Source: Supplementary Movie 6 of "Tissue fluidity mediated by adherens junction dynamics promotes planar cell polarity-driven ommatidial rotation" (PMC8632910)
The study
The authors film developing fly eyes, in which clusters of photoreceptor cells turn within a sheet of interommatidial cells, and test what the kinase Nemo (Nmo) does to cell junctions and tissue mechanics.

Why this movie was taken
It belongs to the photobleaching (FRAP) experiments on adherens junctions. E-cadherin::GFP (knock-in; grey, bright at cell boundaries) is bleached at junctions of interommatidial cells, then imaged over time. Methods: a 0.8 × 10 µm area covering two adjacent cell boundaries, bleached by up to 80%, five planes 0.6 µm apart, one time point every 20 s. Single panel; the clock runs from 00:00 to 24:20, read as min:s (74 frames fit 20 s steps). No scale bar. Unsure: the genotype (control, nmo loss-of-function or Nmo gain-of-function; text order suggests loss-of-function), and the bleach length, because a supplementary list calls Movie 6 a 1 µm bleach of a single boundary.

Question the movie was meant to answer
How does E-cadherin signal at the bleached boundaries behave over time after bleaching, and at what rate?

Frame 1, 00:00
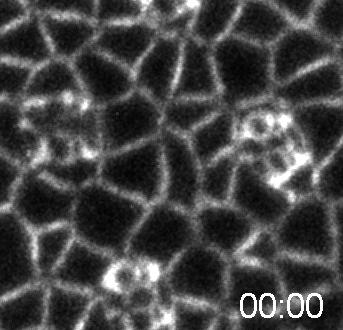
Two populations share this eye epithelium. Photoreceptor clusters, with small, tightly packed apices, must turn as units within a sheet of broader interommatidial cells, and adherens junctions hold both together. At these junctions, E-cadherin on one cell binds E-cadherin on its neighbour, while catenins link it inside each cell to contractile actomyosin. Cluster rotation therefore probably requires the surrounding junctions to transmit force yet still remodel.

E-cadherin is known from other work to exchange by diffusing within the membrane and by endocytosis, recycling and new delivery, while clustered, actin-anchored molecules move little. Bleaching erases fluorescence without removing protein, so signal returns only as unbleached E-cadherin::GFP arrives. The speed of return reflects exchange, and any lasting deficit reflects a stable pool. Because Nmo may tune this stability, genotype matters, but the frame cannot reveal it.

At 00:00 the sheet is intact: interommatidial cells form irregular polygons outlined by continuous, moderately bright E-cadherin, varying from boundary to boundary. Photoreceptor clusters concentrate far more at some of their contacts, including an intense bar along one side of the right-hand cluster, suggesting stronger adhesion there. No interommatidial boundary shows an unmistakable bleached gap, so this is probably the pre-bleach baseline.

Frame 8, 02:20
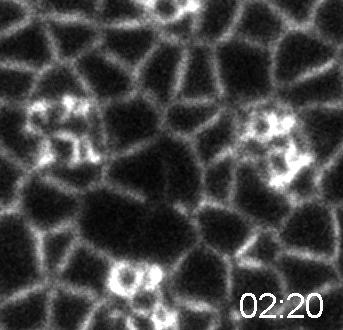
Between 00:20 and 00:40, bleaching removes roughly nine-tenths of the E-cadherin::GFP fluorescence from two interommatidial boundaries and from the short contact that links their vertices, so adjacent cells seem to merge in pairs. This fits the long, two-boundary bleach better than a 1 µm spot. The cells have not fused or lost adhesion: surrounding junctions keep their lengths and arrangement, without the recoil expected if a tension-bearing boundary were cut, so the dark E-cadherin is probably still bonded and carrying load.

Exchange is slow so far. A weak residue at 00:40 sinks into the cell background by 01:20, and by 02:20, at least 100 s after bleaching, only a faint upper line has appeared; the lower boundary is barely detectable. The unbleached stubs on either side of the lost short contact still end abruptly, so little labelled E-cadherin has spread sideways, consistent with clusters anchored to actin. Delivery by recycling or synthesis has not visibly made up the loss either, though it is too early to call this pool immobile.

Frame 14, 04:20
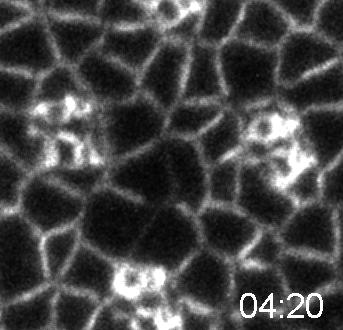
E-cadherin::GFP is now returning to the bleached junctions, but only as a trickle. The lower boundary, barely detectable at 02:20, becomes a thin, continuous line from about 03:40 and again separates its two cells at 04:20. The upper boundary gains a similar small amount, so both reach only about a seventh of their starting signal and remain far dimmer than neighbouring interommatidial contacts. Nearby unbleached junctions also sharpen over these two minutes, so a small focus change may account for part of the apparent gain.

The signal emerges along the lower boundary's length rather than creeping inward from its ends, and the unbleached stubs beside the lost short contact still stop abruptly. That favours delivery from intracellular or non-junctional membrane pools over sliding along the junction, though so faint a line cannot settle it. Most of the bleached E-cadherin has probably stayed in place. The boundary's straight course and unchanged neighbours support the earlier view that adhesion there is intact and still bearing load.

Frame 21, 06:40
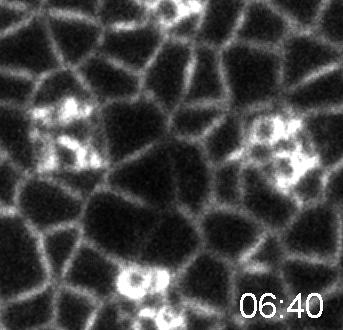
E-cadherin exchange remains slow: about six minutes after bleaching, most of the protein holding these two junctions is probably the original, still-dark population. The upper boundary is slightly more continuous at 06:40, dividing its two cells along much of its length. The lower one looks more diffuse, yet its summed signal has held since 04:20 while unbleached junctions blurred and dimmed, so the earlier gain was probably real and has not been lost. Each boundary now carries roughly a sixth of its starting signal once its neighbours' dimming is allowed for.

Beside the lost short contact, the unbleached stubs fade less abruptly and reach slightly further into the gap. Some lateral movement of E-cadherin is therefore possible, weakening the earlier case against it, although defocus could look the same. Bleaching two whole boundaries leaves few nearby bright molecules to slide in, so recovery in their middles probably depends more on membrane trafficking. The cells keep their neighbours and show no clear junction shrinkage, so adhesion appears stable during this slow turnover.

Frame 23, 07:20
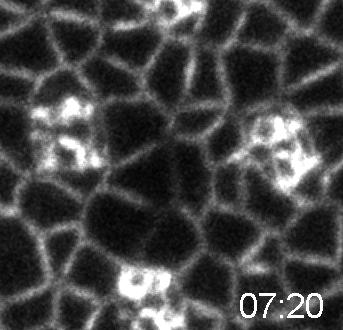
The bleached junctions are still exchanging E-cadherin too slowly for 40 seconds to add a measurable step. Both boundaries remain faint lines of much the same strength as at 06:40, while nearby unbleached contacts soften slightly. Nearly seven minutes after bleaching they are still far dimmer than their neighbours, as expected if most of their E-cadherin is held in long-lived, probably actin-anchored complexes.

The rest of the sheet is not visibly remodelling. Just above the left-hand photoreceptor cluster, two interommatidial cells meet almost at a point at 06:40, share a short edge at 07:00 and nearly lose it again at 07:20; the same edge was present at 00:00 and 04:20. An edge that comes and goes within 20 s is probably a small change in sampled depth, since junctions lengthen and shrink over minutes. The bleached cells keep their neighbours.

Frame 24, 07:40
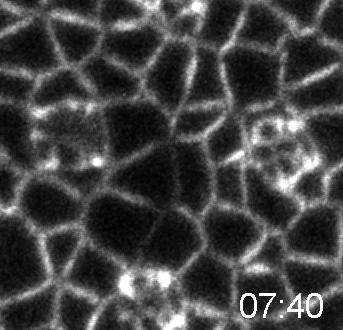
The two tissues probably carry much of their E-cadherin at different depths, and the imaged plane appears to have shifted between them. Within 20 s the intense contacts inside all three large photoreceptor clusters fade together, leaving mainly bright spots at the cluster edges, while interommatidial junctions sharpen across the sheet. The cluster patterns return close to those at 00:00, after having brightened gradually up to 07:20, so a slow drift in depth has probably been reset. Separate clusters would hardly dismantle adhesion in synchrony this fast, given the slow exchange seen so far, so E-cadherin between photoreceptors has probably left the sampled depth rather than been lost.

The shift gives a clearer view of the bleached contacts. Both are now thin, nearly continuous lines, and the lower one runs from the former gap toward the cluster below, yet both have only about a third of the signal of equally focused neighbours. Slow, incomplete exchange therefore still holds, and because unbleached junctions brighten in the same step, this sharpening is not a burst of recovery.

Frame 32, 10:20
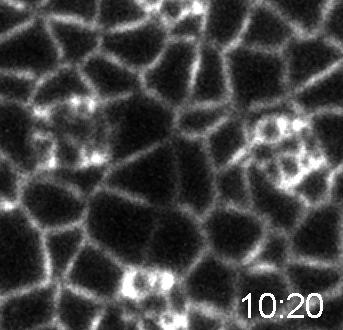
E-cadherin between photoreceptors was indeed still present: ring-like outlines of individual apices emerge gradually from 08:00 in the right-hand cluster, and more weakly in the others. That supports the earlier reading that the sampled depth changed rather than the cells dismantling their adhesion. Rebuilding contacts in several clusters at once is less likely than the plane drifting partly back.

The bleached interommatidial junctions still exchange slowly. Nearly ten minutes after bleaching, both boundaries hold about a quarter of their starting signal, with little gain since 07:40. The lower one looks more diffuse at 10:20 because it has broadened slightly with its softening neighbours, not because its summed E-cadherin signal has dropped. Persistent dimness across focus changes strengthens the case for a large, long-lived pool.

Beside the right-hand cluster, the bright interommatidial contact appears progressively longer and steeper as it reaches the photoreceptors. Local remodelling could do this, but contacts that slope through depth would also seem to change as the plane drifts.

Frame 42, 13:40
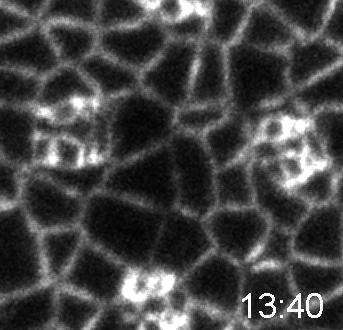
Slow E-cadherin exchange has now rebuilt enough fluorescence to re-outline the bleached cells. Through 11:20 to 13:40 the lower boundary stays traceable as a thin, straight line, and the upper one is also continuous. The short contact between their vertices is refilling too: the once abruptly ending stubs now fade into a dim link. Unbleached neighbours dim over this interval, so sharper focus does not explain the gain, and real, gradual return is more likely. About 13 minutes after bleaching each boundary has regained roughly a third of its starting signal after allowing for that dimming, and both remain clearly dimmer than their neighbours, supporting a large stable pool. Filling along the whole length still favours delivery from trafficking, while the short contact, flanked by bright membrane, allows some lateral spread.

In the left cluster, photoreceptor outlines emerge gradually, including one squarish apex, probably as their junctions re-enter the sampled depth. The bright contact beside the right cluster dims progressively; E-cadherin may be redistributing there, or the sloping contact may be leaving focus. The bleached cells keep their neighbours.

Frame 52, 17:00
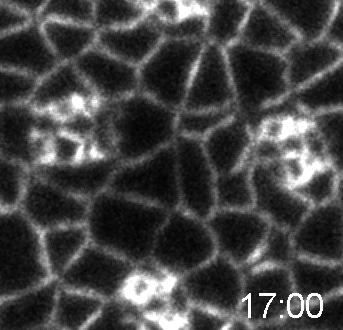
Slow E-cadherin exchange has carried both bleached junctions to a similar, partial recovery. Their signal climbs together until about 15:00 and then levels, and by 17:00 each holds roughly 40% of its starting value after allowing for the dimming of unbleached junctions, or about half the signal of typical neighbours. The short contact between their vertices has recovered further and now joins the surrounding outlines. More than 16 minutes after bleaching, this still fits a large, long-lived pool in the long boundaries, with some sideways supply where unbleached membrane is close. 

The lower boundary, straight at 13:40, bows gradually and most strongly around 17:00, with its right-hand cell bulging into the left. Tension or pressure between these cells may have shifted, so straightness is no longer good evidence of sustained load here. Further up the sheet, a narrow interommatidial cell tapers toward a triangle as its top edge shortens by about a fifth and its base widens, consistent with junction contraction. However, outlines blur in part of the left photoreceptor cluster, so a depth shift could mimic both changes. No exchange of neighbours among the bleached cells or cluster rotation is evident.

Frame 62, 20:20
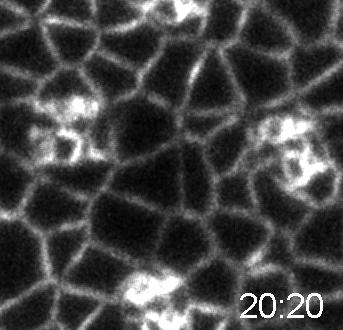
E-cadherin exchange at the bleached junctions adds no visible signal now, nearly 20 minutes after bleaching. Both boundaries stay continuous and level with each other, at about half to three-fifths of typical unbleached neighbours. Return has probably reached a plateau, or continues too slowly to separate from the dimming of the whole sheet; either fits a large, long-lived pool. The lower boundary's bow relaxes steadily after 17:00 and is nearly gone by 20:20. A temporary change in tension or pressure between its cells could do this, as could a slow tilt through the sampled depth.

Elsewhere, interommatidial cells appear to reshape while keeping most contacts. Above the left cluster, a cell that tapered to a near-point at 17:00 gradually regains a flatter top shared with the cell above, an edge it has shown and lost before. The narrow cell further up continues to taper, its top edge shrinking to about three-fifths of its early length. Below the left cluster, one junction tilts progressively as its upper vertex shifts inward. Actomyosin contraction could drive these, but sloping junctions drifting through focus could mimic them. The photoreceptor clusters do not visibly rotate.

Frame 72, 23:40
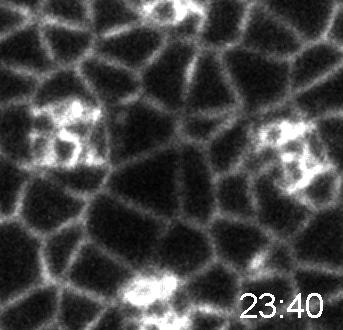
E-cadherin exchange has produced no further visible recovery, and about 23 minutes after bleaching both junctions still carry a clear deficit. Both boundaries become broader and dimmer by 23:40, and the lower one looks nearly dissolved in places, but it keeps a measurable line and both fall in step with unbleached interommatidial contacts. Depth or imaging-induced bleaching is therefore likelier than removal of E-cadherin. Relative to their dimming neighbours they hold steady at about 35–40% of their starting signal, so a plateau with a large stable pool remains the simplest reading.

Below the right-hand cluster, two bright contacts of a small wedge-shaped interommatidial cell, still separate at 20:20, run together into one bright patch by about 21:40. The wedge's tip may be closing as the contacts draw together, or both may slope out of the sampled depth. In the left cluster, the border with the large interommatidial cell beside it changes gradually from a diffuse double trace to one thin, continuous line by 22:40, and small apices on the opposite flank become outlined. These cells could be reshaping, but sloping junctions entering the sampled depth is likelier. The cluster shows no clear rotation.

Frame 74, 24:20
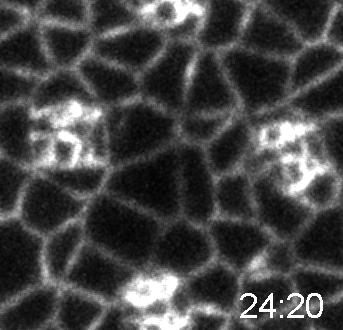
The bleached junctions end the movie still short of E-cadherin::GFP, about 24 minutes after bleaching. Both are dim, blurred lines at 24:20, unchanged over these 40 s within noise, which supports the view that the late softening was not E-cadherin removal. Across the movie, return was slow, incomplete and similar in the two boundaries: it rose for about 15 minutes and then levelled near 40% of the starting signal once the dimming of unbleached junctions is allowed for. That fits a smaller exchanging pool beside a large, long-lived one, probably held by adhesive clustering and actin anchorage. Fitting that rise gives a half-time of roughly 8 minutes, uncertain by several minutes because focus drifted, and without a genotype comparison it cannot be attributed to Nmo.

The short contact between the two boundaries has caught up with the stubs beside it, so supply was better close to unbleached membrane. The merged bright patch of the wedge-shaped cell below the right-hand cluster persists. The bleached cells keep their neighbours, so adhesion there has apparently held throughout, and no cluster visibly rotates in this interval.

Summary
In this eye epithelium, probably a larval disc, E-cadherin junctions bind photoreceptor clusters into a sheet of interommatidial cells, so the tissue must hold together while its contacts remodel. Bleaching erases fluorescence without removing adhesion, and signal returns only as labelled E-cadherin is exchanged. The junctions were continuous at 00:00, and two interommatidial boundaries and the short contact linking them lost about nine-tenths of their signal by 00:40. Little returned by 02:20. Faint lines appeared from about 03:40, rose together until about 15:00, then levelled; both boundaries remained deficient at 24:20. The bleached cells kept their neighbours without recoil, so dark E-cadherin probably kept bearing load. Filling along whole boundaries favours vesicle delivery, while the short contact, flanked by unbleached membrane, nearly caught up with its flanks and probably also drew on sideways movement. In fly embryos and wing discs, E-cadherin recovers by fast diffusion, whose time depends on bleach size, plus slower endocytosis-dependent exchange, and leaves an immobile fraction (PMC4760304). The best reading here is a smaller exchanging pool beside a large, long-lived one. Changes in sampled depth repeatedly altered brightness, notably at 07:40, and no cluster clearly rotated.

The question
Largely answered for this one example. E-cadherin signal falls sharply by 00:40, then returns slowly and incompletely, at much the same pace in both boundaries. Corrected for the dimming of unbleached junctions, they reach roughly a sixth of their starting signal at 06:40, a quarter at 10:20, a third at 13:40 and about 40% by 15:00–17:00, with no clear gain afterwards. A single-exponential fit gives a half-time near 8 minutes (about 6–12). Both figures are approximate, because the correction lumps focus drift with imaging-induced bleaching and only two boundaries are followed. The late dimming at 23:40–24:20 is shared by unbleached contacts, so it is not evidence of E-cadherin loss. A plateau is likely but not proven in 24 minutes. Without a known genotype or a matched control, the movie says nothing about Nmo's effect.

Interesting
1. The short contact linking the two bleached boundaries refills until it nearly matches the unbleached stubs beside it, while the two long boundaries stay at about half to three-fifths of typical neighbours. E-cadherin may slide in over short distances but reach the middle of long boundaries mainly by trafficking. Confidence is moderate, because blur from the bright stubs could contribute. FRAP with short and long bleaches on the same junctions, with and without blocked endocytosis, would test it.

2. A narrow interommatidial cell in the upper sheet keeps a steady top edge until about 13:40, then that edge shrinks to about three-fifths by 20:20 as the base widens, and it recovers only slightly by 24:20. This smooth course suggests junction contraction, perhaps before a neighbour exchange. Confidence is moderate, since depth drift could contribute. Full-depth imaging with labelled myosin, followed by laser ablation of such edges, would test it.

3. Above the right-hand cluster, contacts that meet at offset vertices at 00:00 align into a nearly straight line by 17:00 and 24:20. This could be tension shared across several cells beside a turning cluster. Confidence is low, since part of the offset closes at the depth change of 07:40. Recoil after ablation, compared with unaligned contacts, would test it.

